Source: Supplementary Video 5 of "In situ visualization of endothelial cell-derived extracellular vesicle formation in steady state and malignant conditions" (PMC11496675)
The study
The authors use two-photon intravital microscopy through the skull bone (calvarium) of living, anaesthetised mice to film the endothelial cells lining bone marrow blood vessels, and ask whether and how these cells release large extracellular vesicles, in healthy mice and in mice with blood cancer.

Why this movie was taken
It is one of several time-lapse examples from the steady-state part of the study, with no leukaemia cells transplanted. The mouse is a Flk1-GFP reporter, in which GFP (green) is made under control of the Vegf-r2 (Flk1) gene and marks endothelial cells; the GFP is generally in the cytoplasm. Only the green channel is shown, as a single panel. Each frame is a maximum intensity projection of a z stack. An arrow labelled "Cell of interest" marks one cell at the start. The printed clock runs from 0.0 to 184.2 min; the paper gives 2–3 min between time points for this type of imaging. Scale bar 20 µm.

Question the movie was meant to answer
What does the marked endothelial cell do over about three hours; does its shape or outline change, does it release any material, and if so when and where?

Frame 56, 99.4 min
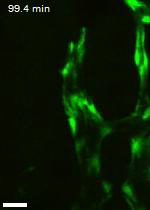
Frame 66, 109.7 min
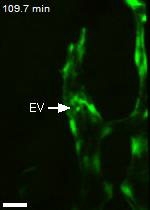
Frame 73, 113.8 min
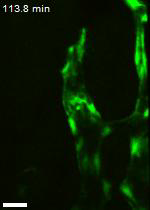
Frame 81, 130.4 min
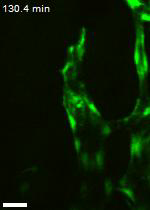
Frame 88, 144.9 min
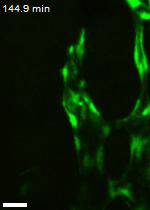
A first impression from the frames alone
Labelled vesicle parts, lingers, rejoins and parts again at one site. Seen: the labelled bleb (103.5 min) becomes a spot of about 3 µm across a dim gap by 109.7 min. It stays beside the arch at 113.8 min, has fused with the apex lump in projection by 122-128 min, and a knob stands out at the same site at 130.4-134.5 and 144.9 min. Known: a body free in flowing sinusoidal blood should leave the field between time points. Inference: release may be reversible, with a thin stalk or adhesion letting the cell retrieve the piece, or one patch of membrane may bleb repeatedly. A single-frame score at 109.7 min would count this as completed release.

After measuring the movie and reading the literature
Labelled vesicle gap closes and opens again
In one film of one bone-marrow blood-vessel cell, a blob labelled as a released vesicle stayed beside the cell, the dark gap between them closed and then opened again within about 23 minutes, but the film cannot show whether it was the same blob throughout or whether it rejoined, touched or only overlapped the cell.

An endothelial cell forms an arch across a bone-marrow vessel. At 105.6 min the arch ends in a hook; at 109.7 min a spot about 3 um wide stands apart from it, labelled 'EV' by the authors. What follows is one event in one cell.

What cannot be tested comes first. The movie is a projection in one colour at 0.83 um per pixel. It cannot show fusion, a thin neck, or whether the spot keeps its identity when it lies against the arch.

What is seen: the gap closes and opens again. On a scale where 1 is no gap, it reads 0.41 at 115.9 min, 0.96 at 124.2 min and 0.33 at 132.5 min, while the peak moves about 4 um toward the arch and part of the way back. The field hardly drifts. A clear gap (0.5 or less) occurs in 1 of 24 time points before the event, 4 of 12 during it and 7 of 25 after 133 min.

Several measurements weaken this. A local peak is present in all 12 event time points, but also in 15 of 24 before, so it does not prove one continuous body; the peak almost vanishes at 124.2 min. Closure goes with lower image sharpness (Spearman -0.54, n=20). Against plain blur, sharp frames blurred to match six closed frames never exceed 0.68 (30 of 30 tests), but a change in focal depth is untested. After 134.5 min the spot cannot be tied to the first one.

The supplement shows evidently the same event in a single 5 um slice with a dark gap, so the first gap is not a projection effect. The figure ends at that stage.

A partial parallel exists in 1 of 5 other movies opened. In Video 2 the gap to the wall reads 0.90, then 0.27, then 0.80 between 101.0 and 111.8 min; the later contact and parting rest on eye.

My reading, inferred, is one body held close to its parent, touching or overlapping and parting (about 0.4). A joined bleb that is drawn back or refuses (0.25), a second piece (0.2) and a depth effect (0.15) remain. Blebs that retract and vesicles held by a thin tube before release are known. What is left as new is this single example, enough to say that here one separated frame does not prove final release. The z stacks from 118 to 132 min would decide.

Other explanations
(1) A bleb still joined by a thin neck and partly drawn back, or refused with the cell: about 0.25. For: the hook becomes the spot, it never leaves, induced endothelial blebs retract in zebrafish. Against: no neck seen; clear gap in MIP and slice.
(2) A different piece after contact, from repeated blebbing or cell break-up: about 0.2. For: peak is lost in the lump at 124 min; clear gaps occur in 7 of 25 later time points; the authors mark fragmentation at 161.5 min. Against: smooth path out and back.
(3) Overlap at different depth or focal shift during contact: about 0.15. For: sharpness correlations. Against: matched 2D blur fails.
A phagocyte holding the piece is untested in one green channel.

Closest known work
PMC11496675 (source, opened): same event, shown as EV formation; what follows is not described in the passages read.
PMC7603353 (opened), nearest for reversibility: Marcksl1-induced endothelial blebs in zebrafish, retraction in 52/100 and persistence in 27/100. Differs: induced basal blebs, no visible parting.
PMC10023159 (opened), nearest for delayed release: C. elegans exophers stay joined to the neuron by a thin nanotube before release. Differs: neurons; no return in the passages read.
PMC4632591 (not opened, abstract): modelled bleb growth and retraction.
Left as new: one in vivo mouse example in which the gap beside a labelled large EV closes and reopens. Fusion is not shown.

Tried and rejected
Held frames: removed. Drift: too small. Projection as cause of the first gap: rejected by Suppl. Fig. 4f. Plain blur as cause of closure: not reproduced in 30 of 30 matched tests, though correlation with sharpness remains. This corrects my first draft, which said the later flicker was largely consistent with focus. An earlier blur test on frame 85 reached 0.85, but only at sigma 1.3, beyond matched sharpness, after the arch peak used had switched. 'Local peak in all 12 time points' as proof of identity: rejected, since 15 of 24 earlier time points also pass. Whole-field isolated-spot count: missed the labelled spot in most frames, not used. Video 2 tracking in checks jumped to the wall; the restricted version finds no spot for much of the contact. The premise that a free body must leave between frames: not safe, as the Video 2 EV stays near the wall after standing clear; flow was not measured.

